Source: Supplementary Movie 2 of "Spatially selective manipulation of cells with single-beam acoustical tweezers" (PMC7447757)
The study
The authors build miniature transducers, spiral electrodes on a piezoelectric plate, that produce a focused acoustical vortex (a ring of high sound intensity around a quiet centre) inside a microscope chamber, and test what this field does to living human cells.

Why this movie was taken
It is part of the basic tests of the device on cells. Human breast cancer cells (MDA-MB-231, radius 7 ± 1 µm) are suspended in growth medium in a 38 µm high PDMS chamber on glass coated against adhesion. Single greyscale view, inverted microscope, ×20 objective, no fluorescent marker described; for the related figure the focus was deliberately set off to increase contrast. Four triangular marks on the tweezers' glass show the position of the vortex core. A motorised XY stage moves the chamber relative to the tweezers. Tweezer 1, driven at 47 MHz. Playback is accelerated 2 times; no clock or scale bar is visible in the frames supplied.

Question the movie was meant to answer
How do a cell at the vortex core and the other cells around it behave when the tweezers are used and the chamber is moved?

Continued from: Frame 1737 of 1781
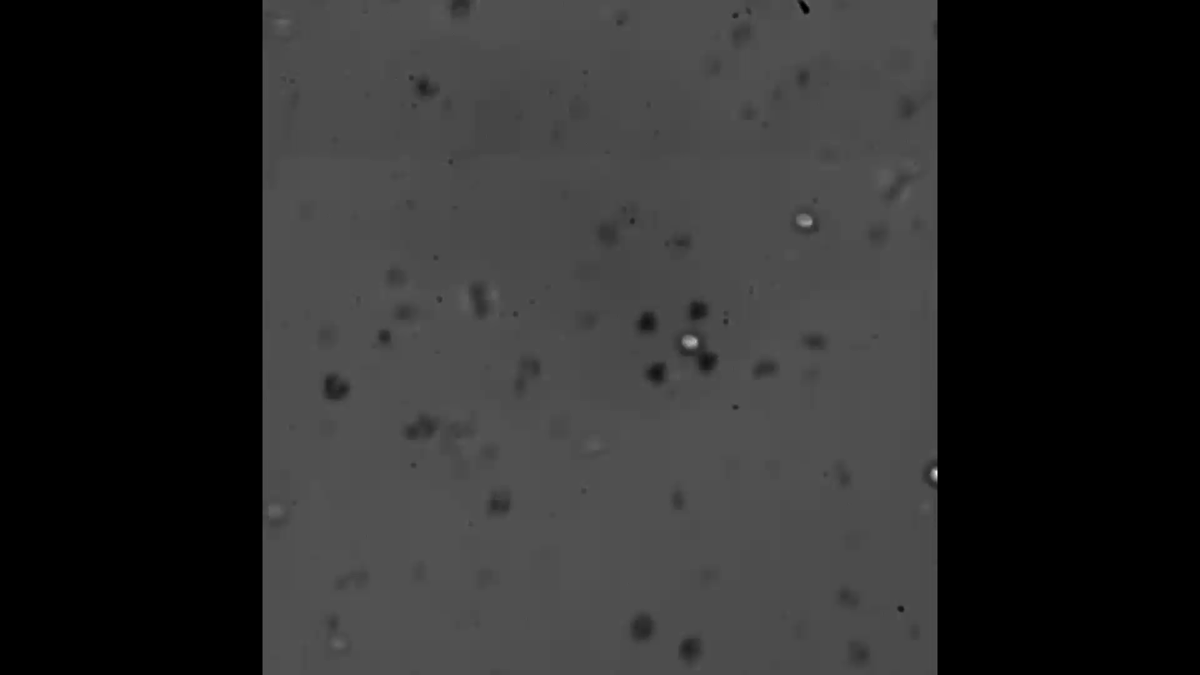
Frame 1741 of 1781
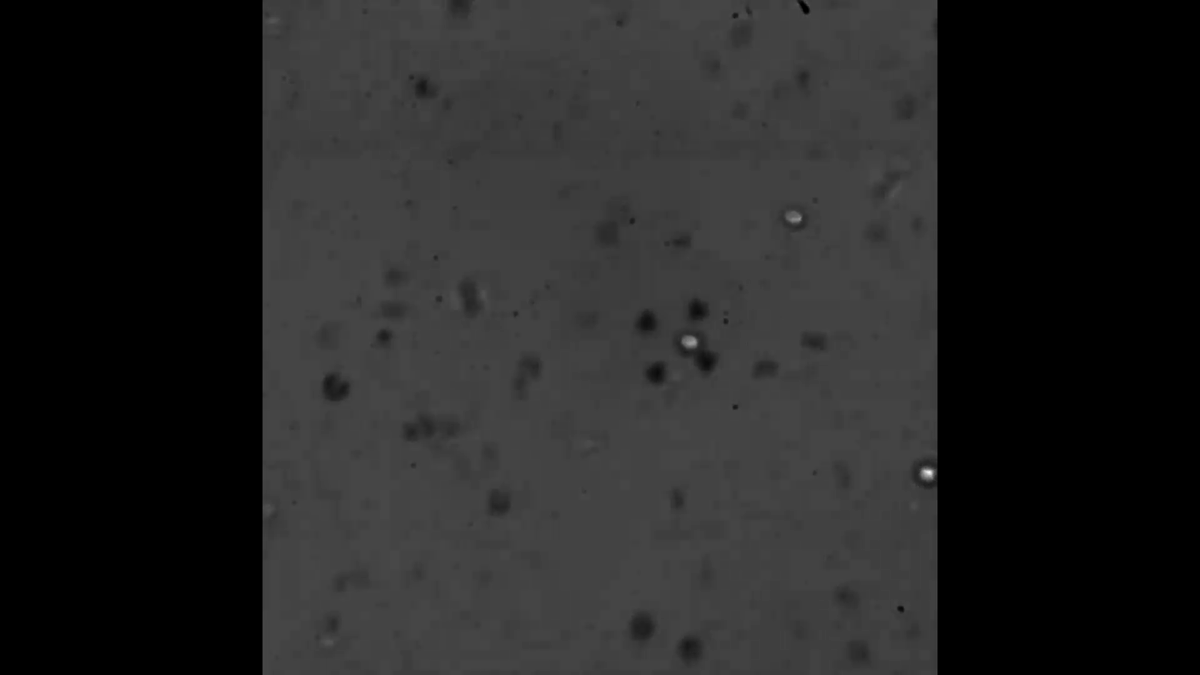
The trap holds the second cell steady as the chamber continues the swing back begun at the last turn, so radiation force still balances viscous drag. The held cell shows no measurable shift against the marks, while the free neighbour moves by about half a cell diameter. The held cell's new offset is therefore steady under continuing drift and shows no sign of slow escape, though the interval is short.

The neighbour is now about seven to eight diameters from the core and moves almost in step with the surface patches, but it remains about half a diameter outward from its usual place among them. A displacement that neither grows nor fades suggests a balance, perhaps between an outward push from the sound and a weak hold on the glass; a lag behind the moving chamber could look the same. Stage motion also brings another round cell fully into view, about twelve to thirteen diameters from the core, too far to test selectivity.

The held cell stays compact without visible blebs, and its release is not yet shown.

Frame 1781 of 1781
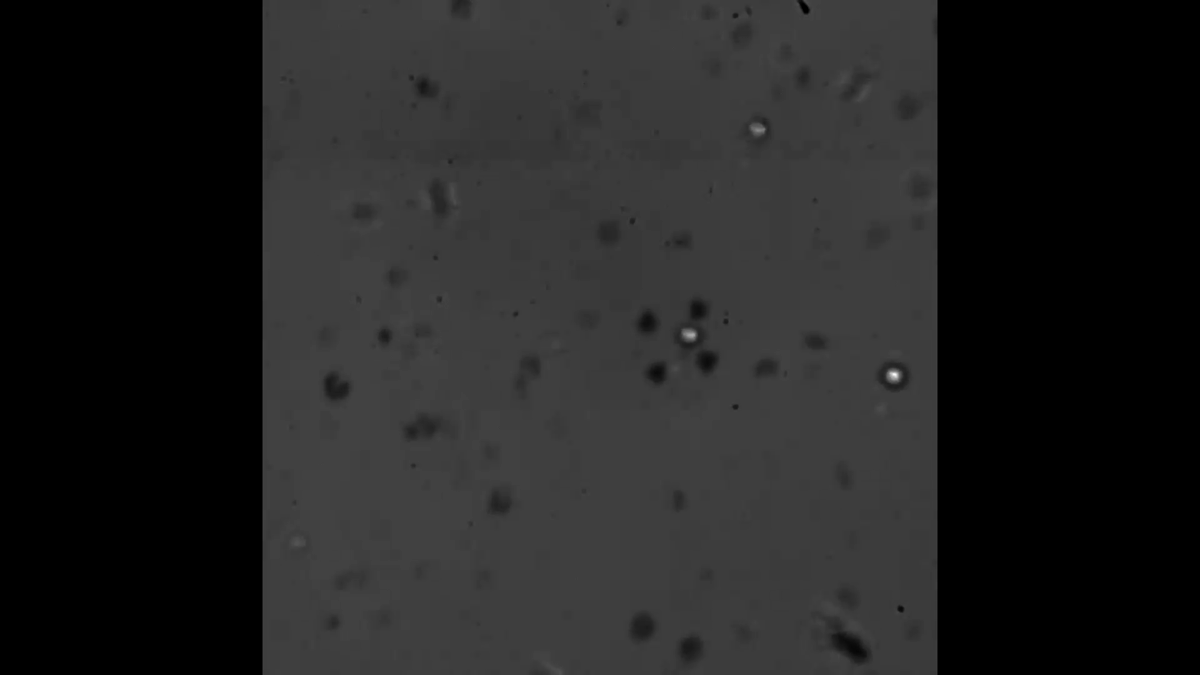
The trap keeps the second cell to the end of the movie, carrying it through one more turn. The chamber's drift pauses, then turns through roughly a right angle. The held cell moves about a third of a diameter among the marks in the new drift direction, as expected of an elastic trap balancing viscous drag.

As the chamber pauses, the nearer free neighbour, about six diameters from the core, moves about half a diameter back toward it while the other neighbour and surface patches barely move. This cancels its earlier outward displacement and restores its usual place among the patches; it then drifts away uncaptured. It was therefore displaced and sprang back, as a cell weakly tethered to the glass might. A change in outer sound with distance, or the end of the flow as the stage stopped, could have released it.

Overall, two cells were trapped in turn and moved among uncaptured neighbours, some of which shifted transiently by up to about half a diameter. Only the first cell's release was seen. The held cell stays compact, but its viability is not reported here.

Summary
Rounded MDA-MB-231 cells, probably kept from spreading by the coated glass, behave as passive bodies. The vortex's radiation force holds one cell near its quiet core while the stage carries the others past. After a title and caption, cells appear just before frame 205. At about frames 215–235, with the chamber almost still, the first cell moves about a diameter inward among the marks and is held. It then passes around and between its neighbours, and its offset swings by about a diameter with the drift, as expected when an elastic trap balances viscous drag. At about frame 775 it is released and travels with its neighbours at once. Stage motion then brings up one of the neighbours it had been steered around. Between about 860 and 920 this second cell is drawn inward in steps while the chamber rests, and is held. The stage carries it away, then back among the original neighbours, and it is steered around them until the movie ends at frame 1781, still trapped. Both held cells stay compact, without visible blebs. Illumination or video brightness varies, so cell brightness says nothing about their condition.

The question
The movie answers clearly for the core cell and partly for its neighbours. Two different cells in turn stayed among the marks during chamber motion (about 235–775 and 920–1781). The first left with no lag behind its neighbours, so holding was reversible, probably by switching the sound off. Neighbours moved with the chamber and were not captured, even at about two and a half diameters (about 215–235 and 601). The second captured cell was itself one of the neighbours first steered around, so at least that one had been free, as the authors' legend also says; the released cell later slid against its neighbours too. Others kept almost the same arrangement from 205 to 1781, shifting by up to about half a diameter near the tweezers and then returning, so weak contact with the glass is likely. Viability is not tested, and no frame reports when the sound is on.

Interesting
1. Neighbours are disturbed at a distance and recover. One was displaced outward by about half a diameter four diameters from the core (562–660). Another shifted toward the core by nearly half a diameter at five to six diameters (1369–1381) and did much the same on a second pass (1663–1672). Surface patches kept their spacing to about a tenth of a diameter throughout. Vortex rings are known to repel particles, and weaker secondary rings can also trap them (PMC6461452); here such rings acting on loosely tethered cells are likely, with moderate confidence, but uneven flow is possible. Test: track cells with sound off and on along the same path, with fluorescent beads in the medium and adhesion blocked.

2. The trap seems stiffer for the second cell. Its offset changed much less with drift, although the chamber moved faster, and it crept and then jumped two-thirds of a diameter while the chamber was still (1021–1093). Higher drive power, cell size, compressibility or several stable positions could contribute; confidence in the cause is low. Test: record drive power, measure each cell's size, and repeat with cells softened by an actin inhibitor.

3. The almost touching pair separated readily (about 215–240), which suggests weak or no cell–cell adhesion; MDA-MB-231 cells lack classical cadherins (PMC2656544). Confidence is moderate. Test: pull cell pairs apart at calibrated forces, comparing E-cadherin-expressing cells.

